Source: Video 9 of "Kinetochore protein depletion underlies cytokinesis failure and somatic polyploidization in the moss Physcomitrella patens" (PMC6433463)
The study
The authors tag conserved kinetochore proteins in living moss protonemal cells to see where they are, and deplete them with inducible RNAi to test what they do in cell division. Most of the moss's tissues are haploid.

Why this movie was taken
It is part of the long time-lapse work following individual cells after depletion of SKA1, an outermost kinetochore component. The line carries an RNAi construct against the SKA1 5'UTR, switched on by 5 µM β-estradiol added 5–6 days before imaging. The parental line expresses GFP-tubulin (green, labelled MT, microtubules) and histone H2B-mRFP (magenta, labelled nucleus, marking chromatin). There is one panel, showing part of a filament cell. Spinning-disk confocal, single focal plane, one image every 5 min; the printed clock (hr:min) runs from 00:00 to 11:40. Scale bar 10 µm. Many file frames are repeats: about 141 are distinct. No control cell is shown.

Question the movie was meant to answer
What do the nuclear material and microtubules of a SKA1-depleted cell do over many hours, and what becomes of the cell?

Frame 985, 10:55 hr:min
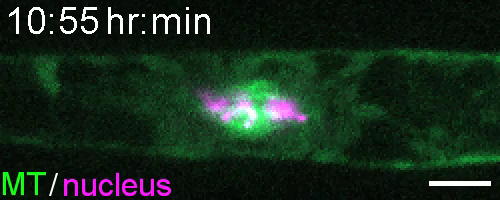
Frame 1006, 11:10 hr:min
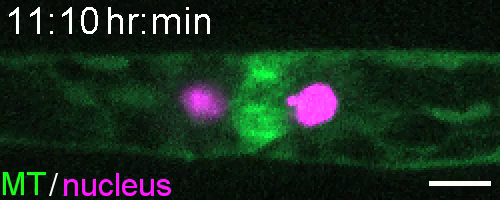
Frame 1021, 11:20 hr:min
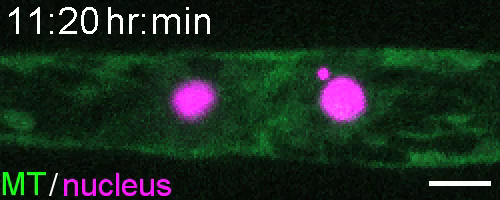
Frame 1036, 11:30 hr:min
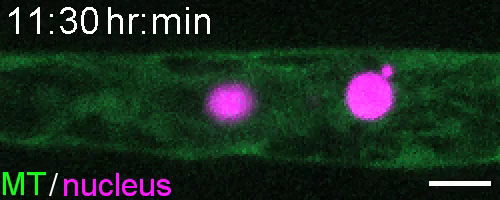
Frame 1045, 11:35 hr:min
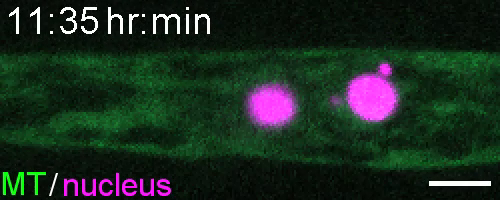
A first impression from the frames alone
Daughter nuclei of the supposedly doubled genome are not larger and stay intensely labelled longer. Seen: 35-40 min after the first anaphase the nuclei are about 8 and 9.5 µm and H2B-mRFP has dimmed and become textured (01:35). At 45-50 min after the second anaphase both are only about 8 µm and still near display saturation (11:40), although two nuclei had pooled their chromosomes. Expected: more DNA usually goes with larger nuclei. Inference: nuclear expansion may be limited by import or membrane rather than DNA content, mitotic exit may be slower after a faulty anaphase, or chromatin may not have doubled. Persistent high H2B signal would fit twice the chromatin packed into a similar volume.

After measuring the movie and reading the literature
Second-division moss nuclei stay bright, not larger
In one moss cell whose two nuclei shared a spindle and divided again, neither new nucleus was measurably larger than its counterpart from the first division and both were at least about 1.3 times brighter, which extra chromatin or extra labelled histone could each explain.

DNA content, three-dimensional volume and unclipped histone signal could not be measured, so the cause stays untested. What can be described is one SKA1-depleted cell, with two daughter nuclei from each of two divisions.

The cell's first division left two nuclei together. Nine hours later they shared one spindle and divided again. Of the new daughters, 2 of 2 are at least about 1.3 times brighter than their first-division counterparts at equal diameter (right 253 or more against 200; left 246 against 186), with no change in background. Neither is measurably larger. The right nucleus is 8.3 µm at 50 min, against 9.7 µm after the first division; the left, compared at equal edge sharpness, is about 6.9 against 6.8 µm. 

The right-hand gap is less secure than it looks. It disappears at one fixed grey level (8.4 against 8.4 µm), and the second nucleus has a slightly softer edge, as if cut off-centre. Its size also matches first-division daughters in three other cells: a control, a CENP-A RNAi cell and an SKA1 RNAi cell. The large first-division nucleus is the odd one, and another failed SKA1 division reached 9.2 µm at about 62 min. I therefore do not claim slowed growth.

More chromatin in a similar space explains the brightness best. Labelled histone before mitosis rises about 1.46 times between divisions, and the metaphase plate is 1.9-2.0 times larger, but only 1.6-1.7 times once well aligned. That is more labelled material, not proof of doubling. Multi-nucleated CENP-A RNAi cells do have more DNA, but they are another line. Histone build-up alone is a serious rival: in fly embryos tagged histone rose 29.5% per cycle with no larger volume.

Slower mitotic exit is unlikely, since phragmoplast microtubules vanish within one frame of the same time. Slow decompaction, limited import or shared cytoplasm remain open.

The source paper uses this cell to show that binucleate cells can divide again. Figures 2 and 3 and both Figure 2 supplements give no post-mitotic nuclear sizes. The nearest paper, PMC5374399, found that nuclei with pooled genomes grow with DNA content in flies; fission yeast shows that DNA need not set nuclear size. What is left as new is a single plant example, with no repeat in 0 of 4 other movies opened, none of which contained a comparable division. Unsaturated z-stacks with a DNA stain over several second divisions would settle it.

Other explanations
1. H2B-mRFP accumulated over the 9 h interphase independently of DNA (about 25%). For: 1.46x proxy; 29.5% rise per cycle in fly embryos. Against: larger metaphase plate, though saturated. Needs a DNA stain; not runnable.

2. Slower mitotic exit (about 10%). For: lagging chromatin at 10:55-11:05. Against: saturated phragmoplast tubulin gone at +25 in both divisions, though B still has 182 v 32 moderately bright pixels, a lag of at most one frame; right nuclei equal in size at +20. Slow decompaction alone is not excluded.

3. Nuclear growth limited by import, membrane or shared cytoplasm (about 40%, compatible with the main explanation). For: fission-yeast size is not set by DNA (PMC9410708). Against: after the first division two nuclei also shared the cell, and one grew fast. No marker; untested.

4. Chromatin did not double (about 15%). Only 1.4-1.7x in aligned plates and 1.46x H2B; partial replication or aneuploidy fits too.

5. Focal plane and display saturation (contributes to the right size gap, most of the left variation). For: gap vanishes at grey 127; B edge softer. Against: an 8.3 µm section of a 9.7 µm sphere needs about 2.5 µm offset throughout (my arithmetic). Clipping makes B look larger, not smaller, at half-maximum. It does not create the matched-size brightness.

6. Unequal inheritance enlarging the first right nucleus (about 10%). Against: left and right carry similar H2B by 06:00. Not excluded for DNA.

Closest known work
Nearest: PMC5374399 (opened, passages read). Live 3D Drosophila maternal-haploid embryos: pooled chromosomes give higher-ploidy daughters whose size and growth after mitosis scale with DNA within an embryo, while available cytoplasm also limits growth. Same: pooled genomes followed live. Differs: there more DNA gave larger, faster nuclei; here neither nucleus is larger, but DNA was not measured, n = 1 cell and the comparison is across time. It also reports histone-GFP rising 29.5% per cycle without larger volume, which resembles the brightness seen here.

PMC6433463 (source, passages read): same cell; somatic doubling and DAPI content, no post-mitotic size or brightness.

PMC9410708 (opened, passages read): fission yeast nuclear-to-cell ratio is not set by DNA amount. Same principle; different organism, no pooled division.

PMC6899009, PMC5436639 (abstracts only, not opened): fission yeast nuclear-size control.

Left as new: a single-cell plant example of post-mitotic nuclei after pooled division that are brighter but not larger. My ten searches returned no plant paper measuring this, which is not proof of absence.

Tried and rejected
- 'Second nuclei grow more slowly' as a firm claim: dropped. Holds for the right nucleus at half-maximum, fails at fixed grey 127, and other first-division daughters are similar in size.
- Exact doubling from plate size: 1.9-2.0x over all frames but 1.6-1.7x when aligned.
- Gain change or bleaching: excluded by unchanged background.
- Overall delayed exit: phragmoplast loss the same within one frame.
- Nucleolus as exit marker: hidden by saturation in B.
- Integrated H2B after division 2: clipped, lower bound only.
- Video 7 SKA1-complete ends near +14 min; SKA1-failure chromatin is fragmented to about +44, then reaches 9.2 µm at about +62, so large nuclei occur in other failed cells too.
- Video 8: FM4-64 shares the red channel and H2B is clipped in the SKA1 panel; weak reference.
- Video 5: too low in magnification. Video 6: viewed only, not measured.

